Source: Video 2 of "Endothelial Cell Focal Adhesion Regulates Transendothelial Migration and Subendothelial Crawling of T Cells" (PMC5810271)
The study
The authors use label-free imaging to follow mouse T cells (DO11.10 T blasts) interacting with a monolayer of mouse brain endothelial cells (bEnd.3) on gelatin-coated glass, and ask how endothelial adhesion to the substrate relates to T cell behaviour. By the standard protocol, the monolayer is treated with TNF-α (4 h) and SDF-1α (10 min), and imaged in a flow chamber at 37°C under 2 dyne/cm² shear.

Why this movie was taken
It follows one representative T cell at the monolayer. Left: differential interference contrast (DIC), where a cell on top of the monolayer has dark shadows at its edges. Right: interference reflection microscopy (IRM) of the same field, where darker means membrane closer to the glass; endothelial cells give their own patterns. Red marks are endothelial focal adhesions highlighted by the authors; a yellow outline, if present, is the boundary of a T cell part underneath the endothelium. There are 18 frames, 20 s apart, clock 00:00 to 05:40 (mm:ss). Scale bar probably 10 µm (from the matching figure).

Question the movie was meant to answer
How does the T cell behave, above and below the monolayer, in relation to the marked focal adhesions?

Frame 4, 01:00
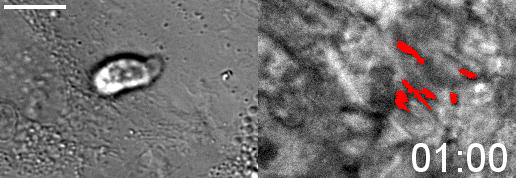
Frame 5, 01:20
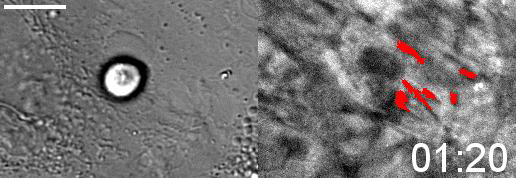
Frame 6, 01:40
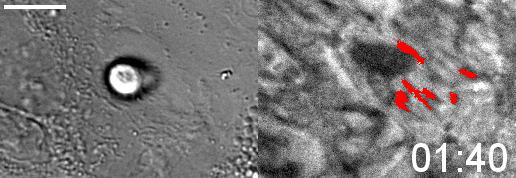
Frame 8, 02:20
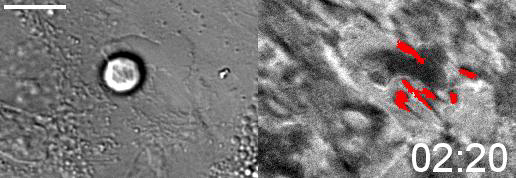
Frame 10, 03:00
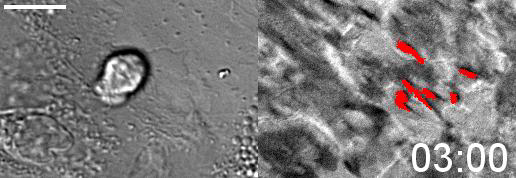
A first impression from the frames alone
A probable subendothelial probe wraps the lower end of one adhesion, threads an adhesion gap of about 3 µm, then is withdrawn without the body following. Seen: the dark IRM contact appears at 01:00, borders the upper mark at 01:40, passes around its lower end by 02:20 and tapers beside a further small mark at 02:40. It is retreating at 03:00 and gone by 03:40. Throughout the advance the body stays a nearly stationary, strongly shadowed ball, uncoupled from the probe. Established: leukocytes can send protrusions through endothelium before the nucleus crosses. Inference: focal adhesions steer the probe and may limit its useful space, so a leukocyte could test and reject a basal route before committing its nucleus. Spontaneous retraction fits equally well, because the gaps ahead look hardly narrower than the one passed.

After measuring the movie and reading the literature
T cell foot explores under endothelium, then withdraws
In one T cell, a thin foot is pushed under a blood-vessel cell layer, squeezes between two anchor points of that layer and is pulled back before the cell crawls away; the authors report this very event, and why the foot withdraws stays untested.

What cannot be settled comes first: why the foot withdraws. That needs a retraction rate away from adhesions, altered adhesions, a nuclear label and 3D imaging, none available here. The one test I could run went against adhesion spacing as the block: in Video 3, 2 of 2 whole T cells pass a marked gap of 2.59 µm, narrower than the 3.27 µm gap here.

The observation itself is right, for one cell of one. A T cell stops on the endothelial layer and rounds up, and a dark close-contact patch appears at the glass beneath it. It grows from nothing at 00:40 to about 60 µm² by 01:40 and is within noise by 03:40. It runs along the lower side of the upper marked adhesion, turns its lower end between 02:00 and 02:20, and reaches part of its far side. Its neck in the gap is about 2 µm wide. Between 02:40 and 03:00 the far part disappears. DIC shows a thin outline around the patch. Drift and brightness changes do not explain it.

Two details need correcting. The foot does not merely taper beyond the gap: it fans out and forks, as the authors' own outline shows. And the body is stationary but not inert: its projected area is roughly a third smaller while the foot is out and recovers afterwards, although rounding alone could do that.

The identity of the patch is well supported but inferred. Video 1 shows the same arrangement, a shadowed ball above and a dark foot below, before a completed crossing (1 cell). That adhesions shape the foot is likely; that they caused its withdrawal is less likely than not. The foot had cleared a gap, and the openings ahead measure 5.6, 3.1 and 2.4 µm. Spontaneous retraction fits at least as well.

The finding is not new. The source paper states that 11 of 40 T cells withdrew pseudopods from beneath the endothelium on meeting focal adhesions, and cites this movie. Figure 4A displays this cell, with the foot pinched between the marks. The exploring and barrier ideas are in its abstract. A later paper shows neutrophils bending round endothelial adhesions with a 2 µm minimum gap, and discusses trial protrusions and the nucleus as a gauge.

What is left is small: withdrawal after successful passage of a gap, in one cell. I score it low, as a correct observation already in the source paper.

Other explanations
1. Spontaneous or polarity-driven retraction unrelated to adhesions (0.5 as cause of withdrawal). For: the gap comparison above. Against: the paper's 11 of 40 retractions on meeting adhesions and low adhesion density at crossing sites; but no retraction rate away from adhesions is given, so this does not settle it.
2. Something else stops the body: nucleus, tightness of the junction or pore, weak signal (0.15). Not testable here. Video 3 shows whole bodies pass 2.59 µm once already underneath, which speaks against simple adhesion spacing but not against a tight pore.
3. Endothelial basal membrane settling on the glass, or a lamella on top (0.05). Against: timing and place follow one T cell, DIC outline, return to baseline; cells on top leave no IRM trace in f1-f3 and in Video 1.
4. Focus, drift or display artefact (below 0.02). Against: local change far above leave-one-out noise, small shifts.
(Probabilities for 1, 2 and adhesions as cause, 0.35, are conditional on a real foot; 3 and 4 concern whether it is one.)

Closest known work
PMC5810271 (source, opened): same cell, event and interpretation. Nothing of the first reader's central claim is left as new; only the gap widths and body area are extra measurements.
PMC8167051 (opened by passages), nearest other paper: neutrophils under endothelium steer around focal adhesions, minimum gap 2 µm, more adhesions slow basolateral crawling; discusses protrusions tried in several routes and the nucleus as a gauge. Differs: neutrophils, mostly after crossing, fluorescence TIRF.
PMC6051341 (not opened; abstract opening only): pseudopod protrusion during monocyte crossing.
PMC8437435 (not opened; abstract opening only): endothelial junctional protrusions as preferred crossing sites.

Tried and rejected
Drift, repeated frames and global brightness change: do not explain the patch. Leave-one-out noise: higher than the first estimate, up to 11.9 µm² in f15, but in small patches. Gap width as the limit: a narrower gap in Video 3 is passed by whole cells. My earlier suggestion that the body fails to fit is weakened by this. Weakening of the upper adhesion: untestable, the painted marks hide its pixels. Body tracking failed in f11-f12; replaced by seeded segmentation (a check crashed). DIC registration unreliable, not used. Retraction in Videos 1 and 3: not seen in the sheets viewed, not every frame inspected. Six literature searches found nothing closer.

